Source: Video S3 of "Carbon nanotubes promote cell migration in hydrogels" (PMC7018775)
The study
The authors mix carboxylic-functionalised multiwalled carbon nanotubes (CNTs) into glycol-chitosan hydrogels at several concentrations and test how this affects recruitment, migration and adhesion of immortalized human vocal fold fibroblasts.

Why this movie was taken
It is one of four recruitment films (0, 250, 500 and 750 µg/ml CNT); this one is CNT500, 500 µg/ml. A cell-free hydrogel droplet was set in a well and covered with a suspension of fibroblasts labelled with the membrane dye Vybrant DiI (shown orange). The gel itself is not stained. After 24 h of incubation, the border of the droplet was imaged by time-lapse confocal microscopy. Single panel; in the paper's matching figure the hydrogel is on the left side of the images. The printed clock runs from 0 to about 13.5 h, with roughly 29 distinct frames (so about 30 min apart, inferred). Scale bar 100 µm. The small colour bar at lower right is labelled Time; its use is not explained.

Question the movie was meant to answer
How do fibroblasts surrounding a CNT500 hydrogel droplet move relative to the droplet over time, if at all?

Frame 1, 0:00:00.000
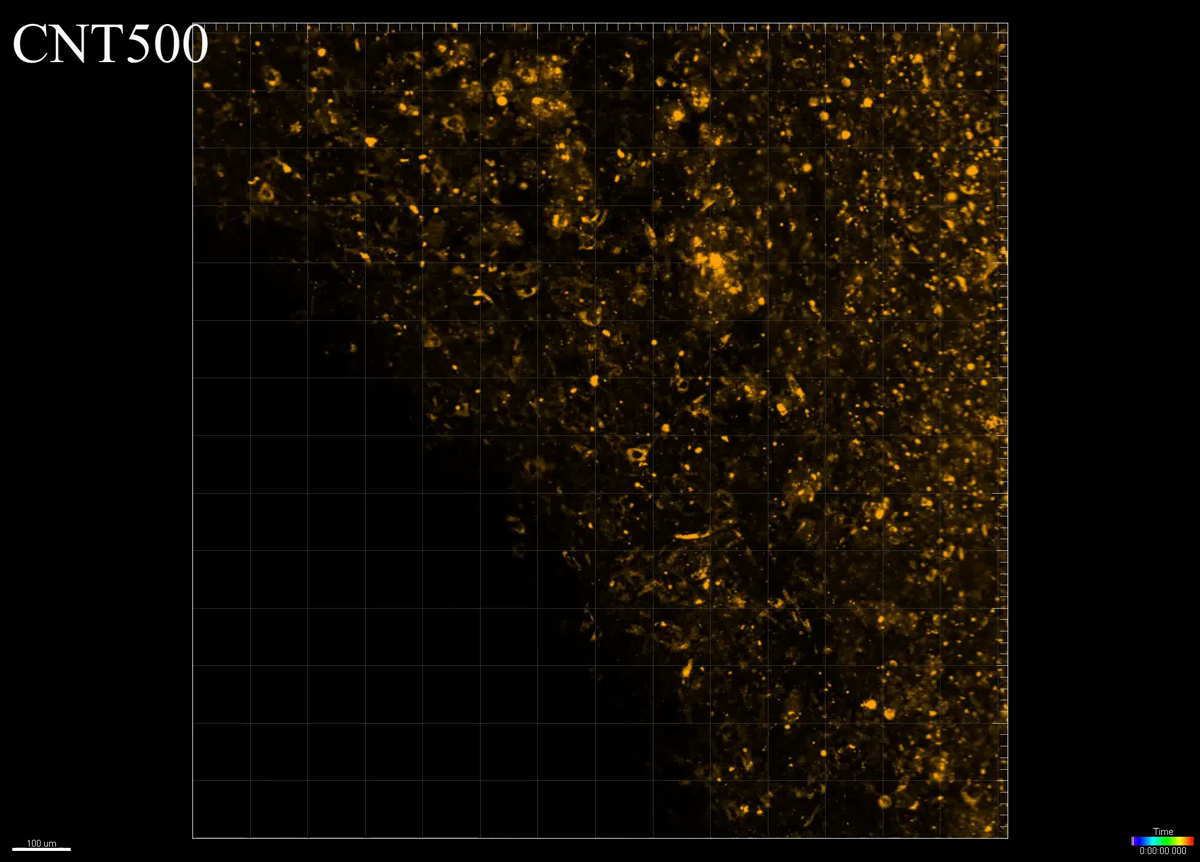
Vocal fold fibroblasts build and remodel the collagen- and hyaluronan-rich lamina propria, so an implanted gel helps repair only if these cells reach it, grip it and move in. Fibroblasts normally crawl by pushing out actin-driven protrusions, anchoring them through integrins and pulling the rear forward with myosin. Glycol-chitosan offers few native integrin ligands; carboxylated nanotubes probably add stiffness, nanoscale texture and sites where serum proteins can adsorb. The experiment asks whether cells around such a gel advance toward it, stay put or drift away.

After 24 h together, the fibroblasts form a crowded population that ends along an irregular diagonal front, with an almost cell-free area beyond it on the side where the droplet is expected. Because the gel is unstained, and nanotubes can absorb light, this front may not be the exact gel edge, and dim cells inside could be missed. DiI outlines some cells as rings around unlabelled interiors, while a few near the front are spindle-shaped, suggesting they have attached and spread. Many others are compact and round or clumped, so adhesion looks uneven. The fine puncta are probably vesicles, membrane fragments or debris, since DiI marks membrane rather than viability. One frame cannot show direction; the front is the baseline.

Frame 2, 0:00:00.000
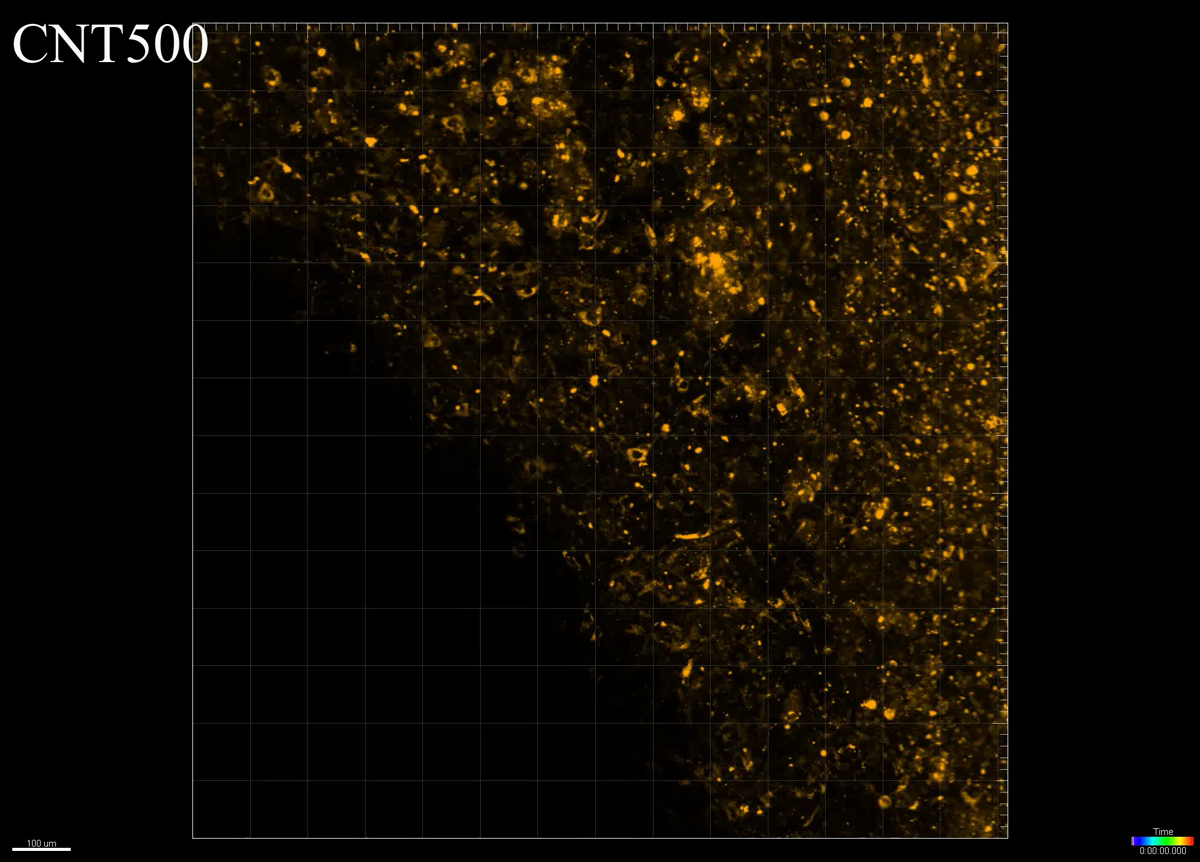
The fibroblasts have not been given any time to act: the clock still reads 0:00, and every ring-shaped cell, spindle, clump and punctum sits where it did before, as does the cell front facing the presumed droplet. This is the same time point shown again, so the lack of movement says nothing about whether the cells are stationary, adherent or unable to migrate.

It does leave a firm baseline. The ring-outlined and spindle-shaped cells near the front, and the large bright clump deeper in the population, are distinctive enough to follow. If fibroblasts are crawling toward the gel, individual cells should move by different amounts and change shape as they protrude and retract. If instead the whole field shifts together, drift, or swelling or shrinkage of the gel, would be a likelier cause.

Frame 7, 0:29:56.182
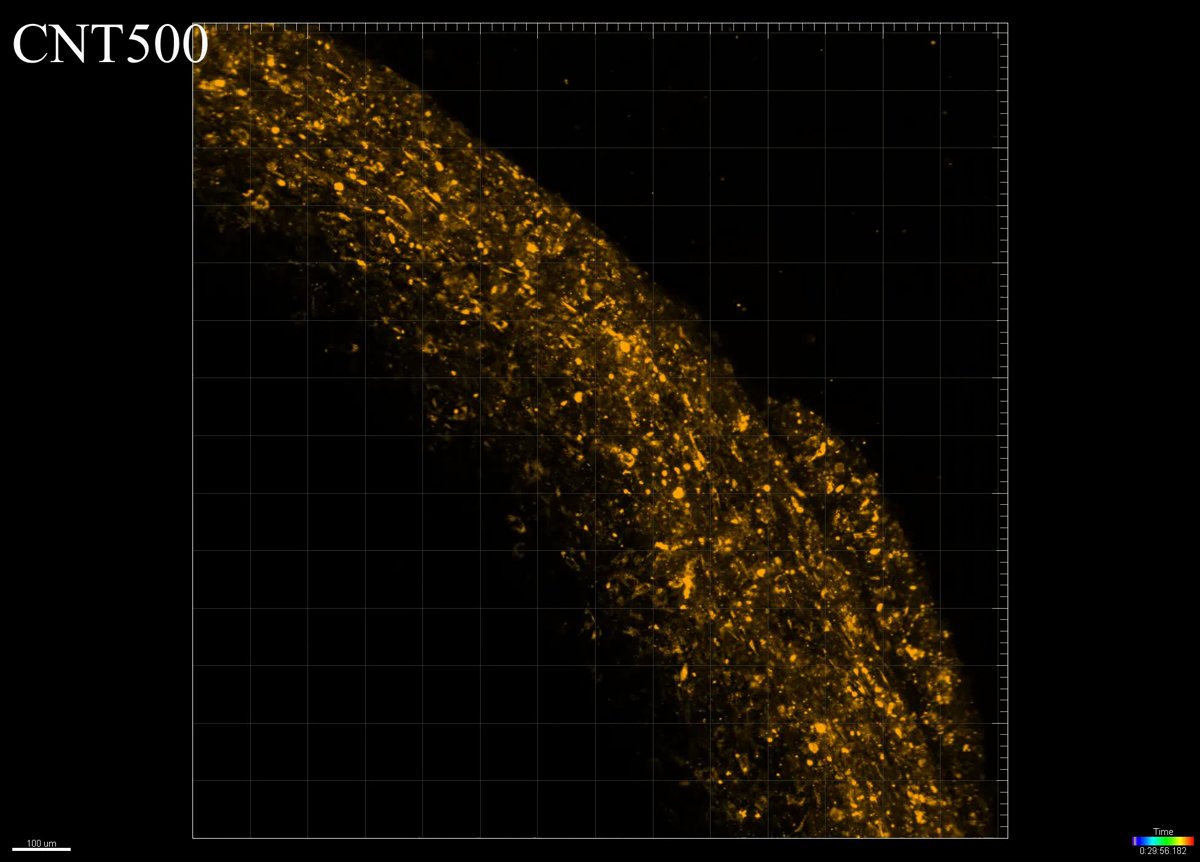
The fibroblasts have pulled in as one connected sheet, with its free side collapsing toward the presumed droplet. In 30 min the outer cells have vacated several hundred micrometres of the well, leaving only scattered puncta, while landmark cells along the inner front have hardly moved. The bright clump deeper in the population appears to have shifted roughly 200 µm toward that front, and displacement grows with distance from it. That gradient means compression against an anchored edge, which argues against whole-field drift.

Crawling fibroblasts typically cover well under 1 µm per minute, far too slow for this. Stored tension in a cohesive layer probably overcame its adhesion to the well. Dense 3T3 fibroblast layers on another substrate peel in 5–25 min after shaking or a medium change, leave few cells behind, and still shrink when Rho-kinase or actin remodelling is blocked (PMC13274700), so fresh myosin pulling need not drive the recoil. The study's other three films, including the nanotube-free gel, show the same collapse in the same interval. A shared trigger such as handling is therefore likely, and nanotubes are not required. A dark crease beside an outer lobe suggests folding. The inner front has not advanced, so invasion of the gel is not shown.

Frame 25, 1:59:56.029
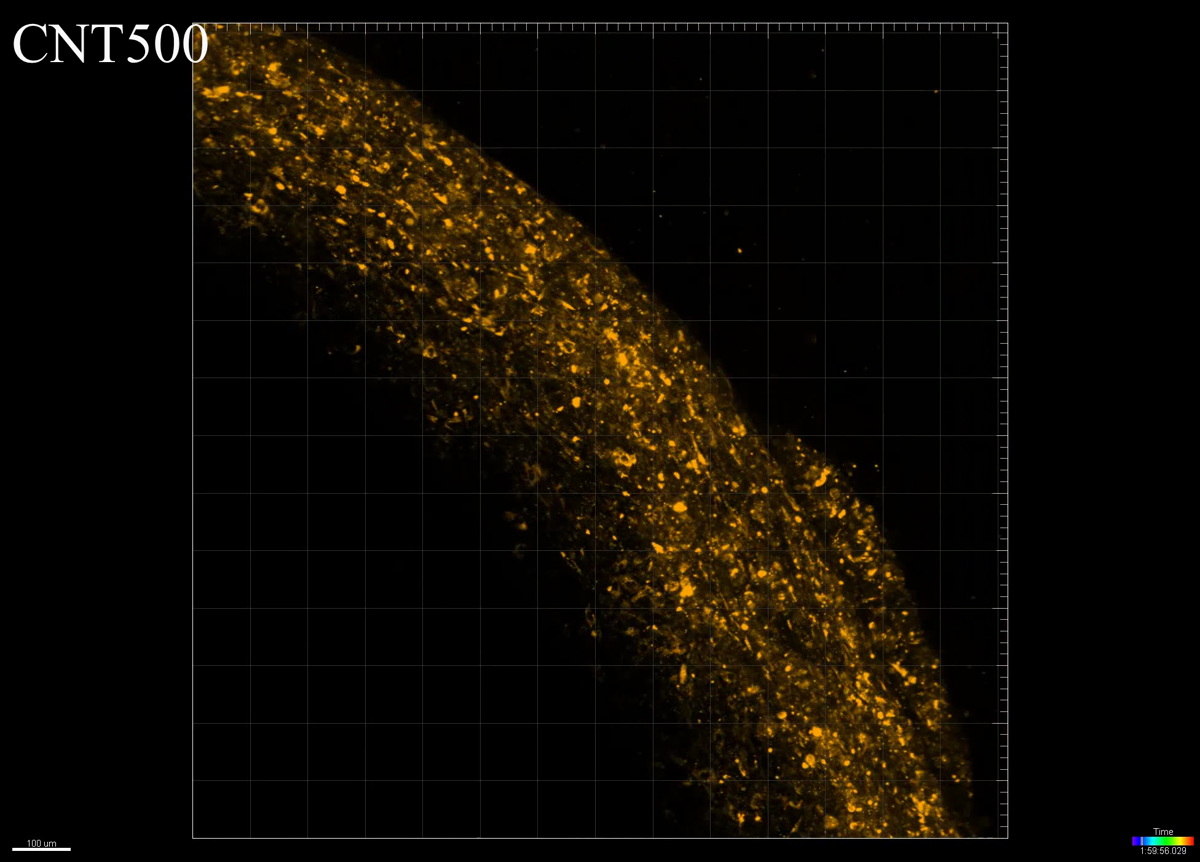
The fibroblast sheet has passed from fast recoil into slow compaction, as a contractile tissue does when internal tension nears balance with the anchorage and viscous resistance that hold it. The outer lobe keeps settling against the main band: a bright cell within it moves about 40 µm in 90 min, roughly 0.5 µm per minute and mostly along the band, while the lobe's free edge draws inward and the dark crease narrows. Cells in the middle of the band shift about 10–25 µm, and landmarks at the inner front barely move, so contraction is still borne by the loose outer side.

This speed alone would fit crawling, but neighbours largely keep their arrangement, which favours shared movement. Myosin-driven tension passed through cell-cell contacts probably continues to tighten the sheet, and the spindle cells lying along the band may be aligned by it. Passive relaxation of the fold could also contribute. The stationary inner front gives no sign of invasion, nor of gel shrinkage there.

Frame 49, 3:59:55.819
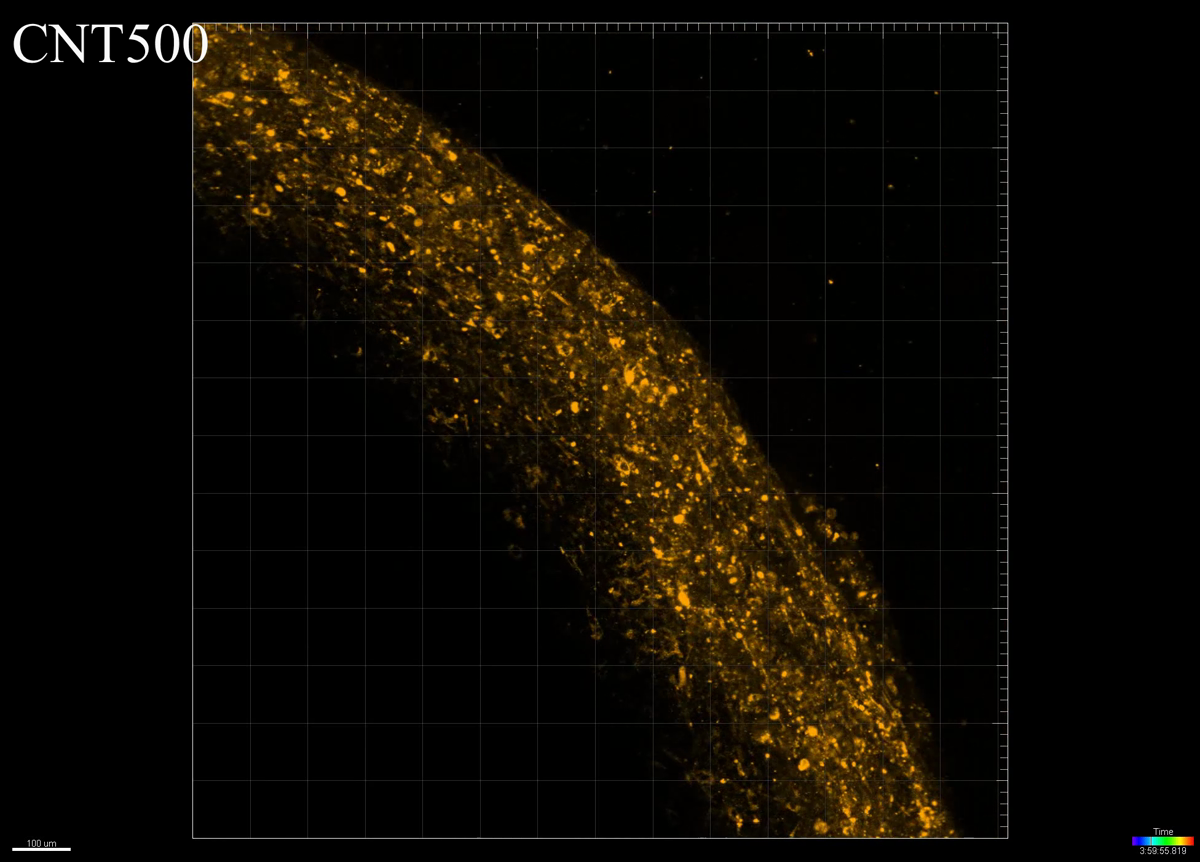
The fibroblast sheet is still drawing its loose outer lobe into the main band, at a gradually slowing pace, as a tissue does when tension nears balance with the resistance holding it. A bright cell in the lobe moves about 55 µm in 2 h, near 0.45 µm per minute, compared with about 0.55 over the previous 90 min. Its path has also turned: more of it now points inward, toward the band and the presumed gel, than along the band. The lobe's free edge retreats by about 65–70 µm. Sustained myosin contraction against viscous cell-cell and matrix resistance would give this slow creep, but so would passive relaxation of a fold, and the slowing does not separate them.

The lobe narrows and its cells dim while neighbours in the band stay bright, which suggests that it is tucking out of the focal plane as well as shrinking; bleaching or death would not explain such local loss as simply. Elongated cells beneath it align along the band margin, probably following the line of tension. Mid-band cells move 10–20 µm, and the inner front scarcely at all. That inner side therefore still behaves as the anchor, without visible advance into the presumed gel.

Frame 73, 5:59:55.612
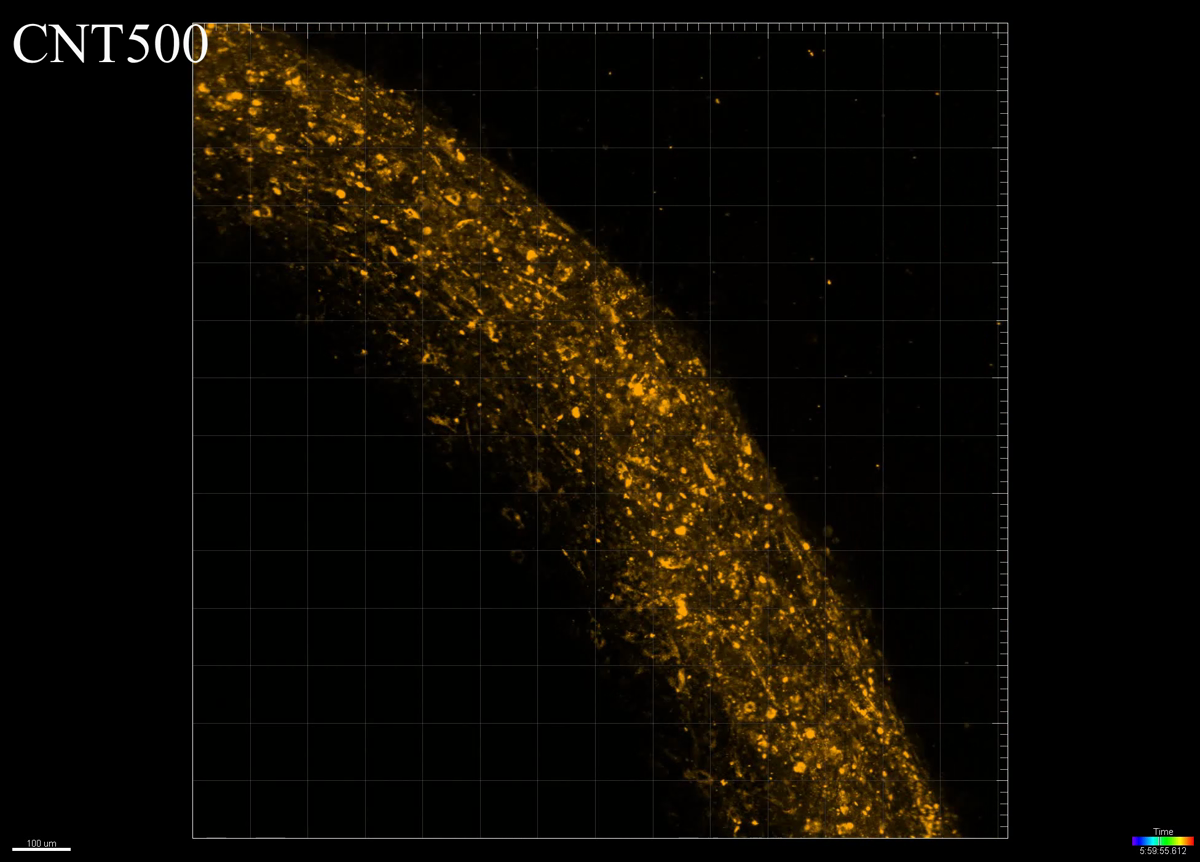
The fibroblast sheet has nearly finished absorbing its loose outer lobe and now presents a smoother free edge, as a contractile tissue does when tension runs along its margin. The lobe's cells fade mostly within the first hour, until little more than a faint ring-shaped cell remains, while their neighbours in the band stay bright. That supports tucking or movement out of focus, though detachment cannot be excluded.

Elongated cells along this margin now form clearer parallel streaks. They are probably aligned by shared actomyosin tension, although the lobe's loss may simply have uncovered them. Margin cells move about 25–30 µm along the band in 2 h, roughly 0.2 µm per minute and slower than the lobe before; mid-band cells still creep 10–20 µm. Landmarks near the lower end barely shift, so the band may also be compacting lengthwise. The inner front remains anchored, with no visible entry into the presumed gel.

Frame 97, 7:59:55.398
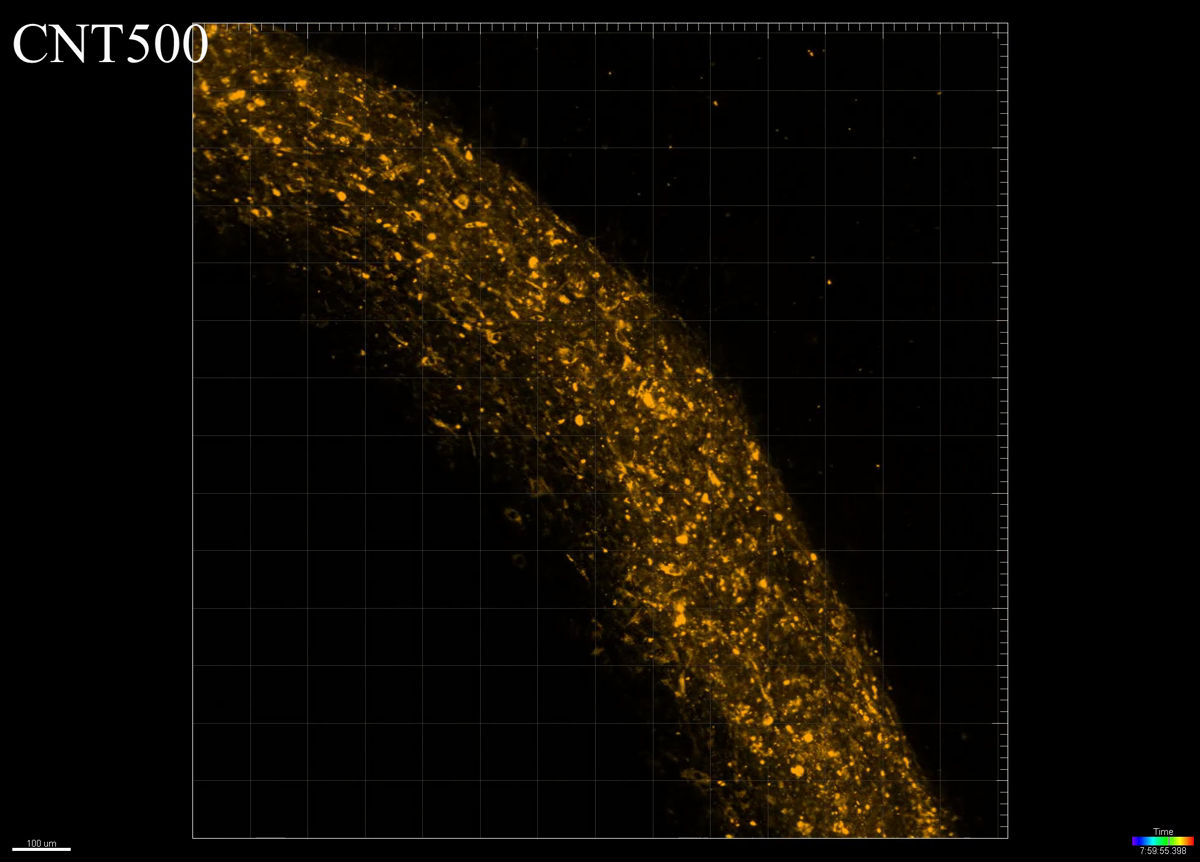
The fibroblast sheet has finished taking up its loose lobe and now creeps as a shearing tissue, its outer side sliding along the band over an anchored inner side. Cells at the free margin and the bright mid-band clump move about 15–25 µm in 2 h at a fairly steady 0.2 µm per minute or less. Deeper cells move about 10–15 µm, cells just behind the inner front only about 5 µm, and the outermost ring-shaped cells stay put. Cells at both ends of the band move less, and regional strain is about 2% lengthwise in 2 h: shortening in the lower half and lengthening in the upper half.

The last lobe cell disappears, and the lower margin then draws in by only about 5 µm, so tissue there is nearly settled. The parallel streaks there fade, probably because those cells pass through focus as the margin rolls. Elsewhere the once smooth free edge frays: by the end of this interval fine, thread-like processes stand out from the margin near the middle of the band, pointing away from the presumed gel. They may be new protrusions or threads pulled out as neighbours slide past, so some cells at this edge are not simply passive passengers or are still tethered outside it. Both myosin tension and passive viscoelastic relaxation could drive the creep. Nothing shows entry into the presumed gel.

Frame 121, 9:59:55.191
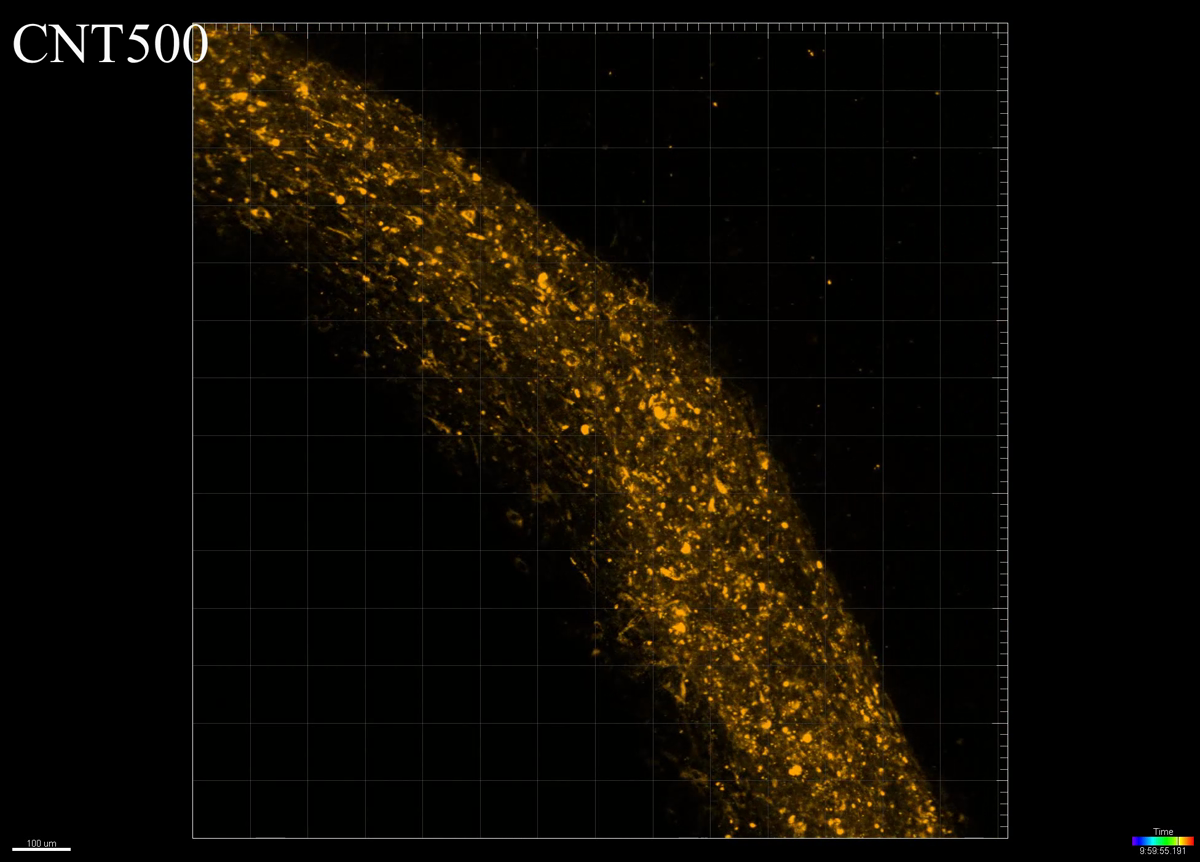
The fibroblast sheet begins to speed up along its upper free margin, which an unloading fold should not do by itself; continued myosin pulling, or an anchorage giving way, fits better. Cells there move about 25–35 µm in 2 h, up from about 15, and most of the gain comes in the last hour, when they reach nearly 0.4 µm per minute. The bright mid-band clump keeps its earlier pace, at about 25 µm. Cells at both ends and along the inner front move only a few micrometres or not at all, so the acceleration is local.

The upper band is stretched lengthwise: an upper ring-shaped cell and a nearly fixed neighbour separate by roughly 8%, while the distance from the clump to a bright cell near the lower end shortens by about 4%. The upper margin draws inward by about 25 µm and flattens, as an edge under tension would, whereas the middle pushes outward by about 10 µm into a shoulder, probably because compressed tissue accumulates there. Fine processes persist along the shoulder. Neighbours largely keep their order, so this is tissue deformation rather than individual migration. The outermost inner cells still grip their position, with no visible entry into the presumed gel.

